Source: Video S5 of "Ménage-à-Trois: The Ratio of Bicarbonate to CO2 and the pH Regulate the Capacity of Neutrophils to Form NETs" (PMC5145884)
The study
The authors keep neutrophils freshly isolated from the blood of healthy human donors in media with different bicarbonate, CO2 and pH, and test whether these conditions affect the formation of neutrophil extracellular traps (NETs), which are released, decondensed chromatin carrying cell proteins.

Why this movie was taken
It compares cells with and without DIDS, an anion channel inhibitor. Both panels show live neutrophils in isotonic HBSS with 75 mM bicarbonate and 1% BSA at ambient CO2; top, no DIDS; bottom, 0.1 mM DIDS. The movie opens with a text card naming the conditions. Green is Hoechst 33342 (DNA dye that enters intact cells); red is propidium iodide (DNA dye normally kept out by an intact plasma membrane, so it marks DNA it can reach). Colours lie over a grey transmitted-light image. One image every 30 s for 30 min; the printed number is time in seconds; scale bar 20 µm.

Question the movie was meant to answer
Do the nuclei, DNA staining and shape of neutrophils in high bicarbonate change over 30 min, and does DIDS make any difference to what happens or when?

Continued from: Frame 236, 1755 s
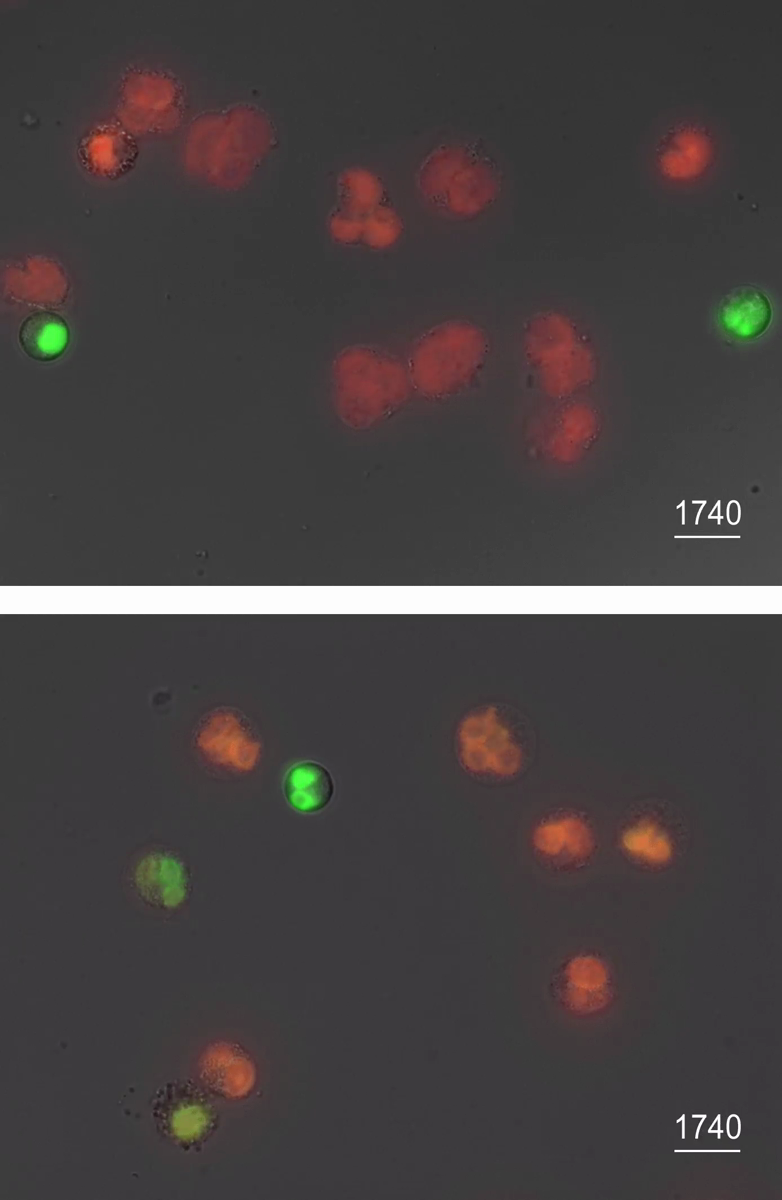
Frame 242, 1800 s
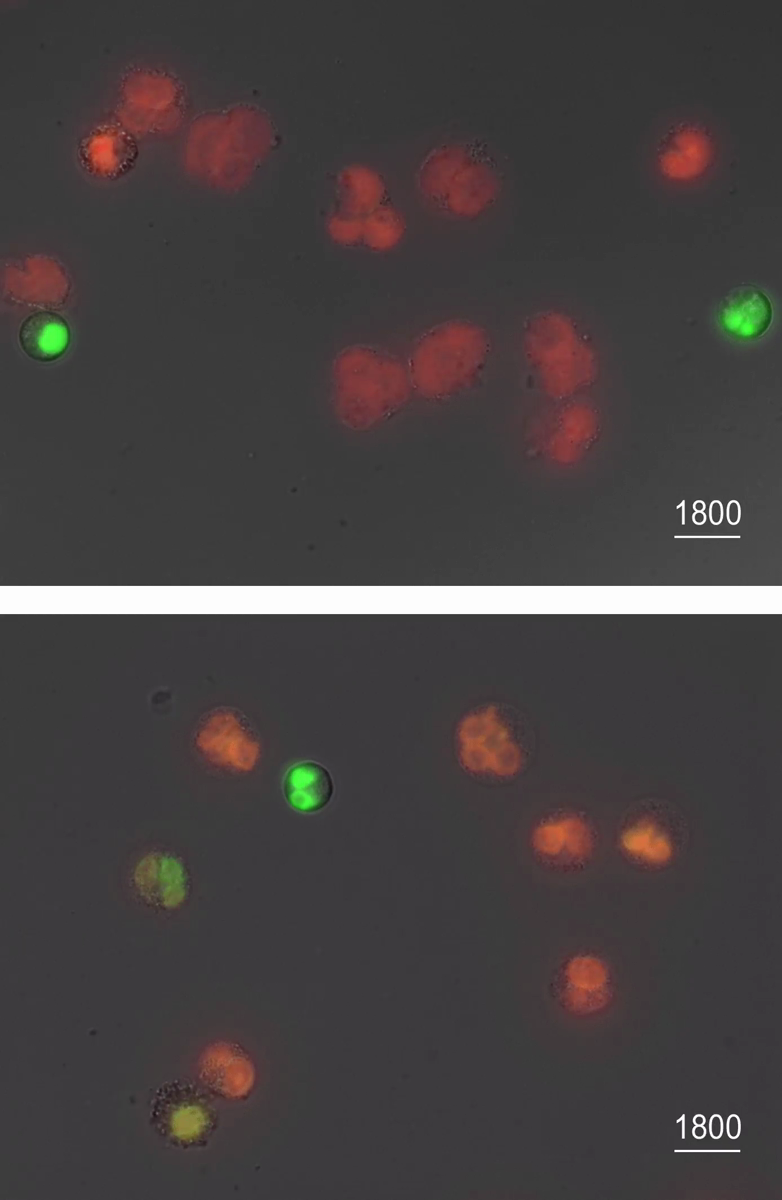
No further neutrophil lyses in this last minute, so the 30 min end at eleven of thirteen permeable without DIDS and eight of nine with it. The survivors keep their refractile edges and bright Hoechst, so cells differ in how long they withstand the alkaline medium.

After lysis, chromatin still changes slowly. The untreated three-lobed nucleus lengthens from about 26 to 27 µm while keeping its lobes apart, so chromatin swells without needing lobe fusion. In a recently lysed DIDS-treated cell, propidium iodide replaces Hoechst in one lobe before the next, probably because dye access or chromatin packing differs between lobes.

The older DIDS-treated nuclei, about 14 to 15 µm across, are no smaller than those of untreated cells that changed shape early, at 11 to 16 µm. The untreated cells that stayed round until lysis reach 20 to 24 µm, wider than an intact cell. Shape history and time since lysis therefore account for the difference without any direct action of DIDS on chromatin. All visible DNA stays in a compact cloud at the former cell: this movie shows lytic death, delayed by DIDS, followed by chromatin swelling that could be an early NET stage.

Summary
Neutrophils in alkaline, high-bicarbonate medium keep an intact barrier and lobed nuclei at first, then lyse one by one. Hoechst climbs early in both conditions, probably from dye loading. By 90 s about four of thirteen untreated cells push out protrusions or thin skirts, against one of nine with DIDS. Untreated cells first take up propidium iodide at 240 s, reaching four by 510 s, eight by 840 s and eleven by about 1410 s. DIDS-treated cells all exclude it at 840 s, although five bleb or ruffle by then; the first takes it up at 990 s, three by 1050 s, and eight are permeable by 1740 s.

Typically the refractile edge fades, the cell pales and often balloons, Hoechst dims and lobes blur, and propidium iodide builds over minutes. Small ions and water probably cross first, loosening chromatin. Nuclei keep widening after lysis, several past the width of an intact cell and out to the ghost's granule-studded rim; total propidium iodide stays steady as they fade, so chromatin is spreading rather than bleaching. In NET formation induced by PMA, chromatin instead fills the cell before the membrane ruptures [PMC6138659]. Bicarbonate entry is a plausible driver, through cytosolic pH or directly on PAD4 [PMC5778117], but none of these was measured. No DNA strands leave the cells.

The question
Yes: nuclei, staining and shape change over 30 min, and DIDS delays this. At 90 s both groups exclude propidium iodide; at 840 s eight of thirteen untreated cells are permeable against none of nine with DIDS; at 1800 s it is eleven against eight. DIDS therefore postpones lysis by 12 to 13 min to the first event, and by about 14 min at the median (570 against 1410 s), without preventing it. It does not clearly change how far nuclei swell: five minutes after lysis they average about 14 µm in both groups.

The movie answers the descriptive question clearly for these 22 cells, but the mechanism only partly. It has one field per condition, and the untreated field is the same recording as Video S1, so that is no independent repeat. There is no normal-bicarbonate or pH-matched control, and no DNA strands or NET protein markers, so lytic death and an early NET stage cannot be separated.

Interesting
Shape history predicts nuclear swelling. The four untreated cells that changed shape by 90 s end with nuclei 11 to 16 µm across, the six that stayed round until lysis with 20 to 24 µm, and the split largely persists at equal time after lysis (11 to 13 against 14 to 20 µm at eight minutes). With DIDS, four cells that blebbed or ruffled have 12 to 14 µm nuclei at five minutes, two smooth ones 15 and 18 µm. Early activation, perhaps with granule protease release or a different calcium history, might alter chromatin. Confidence is moderate for the pattern, low for the cause. Test by tracking many cells with histone citrullination and elastase reporters, with and without PAD4 or elastase inhibitors.

DIDS seems to act before the membrane fails rather than on chromatin: lysis is later, yet swelling afterwards overlaps fully with untreated cells. Slower anion entry or less cell swelling are both possible. Confidence is moderate. Test by adding DIDS before or after permeabilisation, with cytosolic pH and volume reporters, and by comparing inhibitors that cannot crosslink.

Lobes blur and cells swell before propidium iodide is detectable. Small pores may open first, admitting ions and water; slow dye build-up could mimic this. I am fairly sure of the order, unsure of the pore. Test with graded-size dyes, a cytosolic pH reporter, osmotic protectants and gasdermin D inhibition.

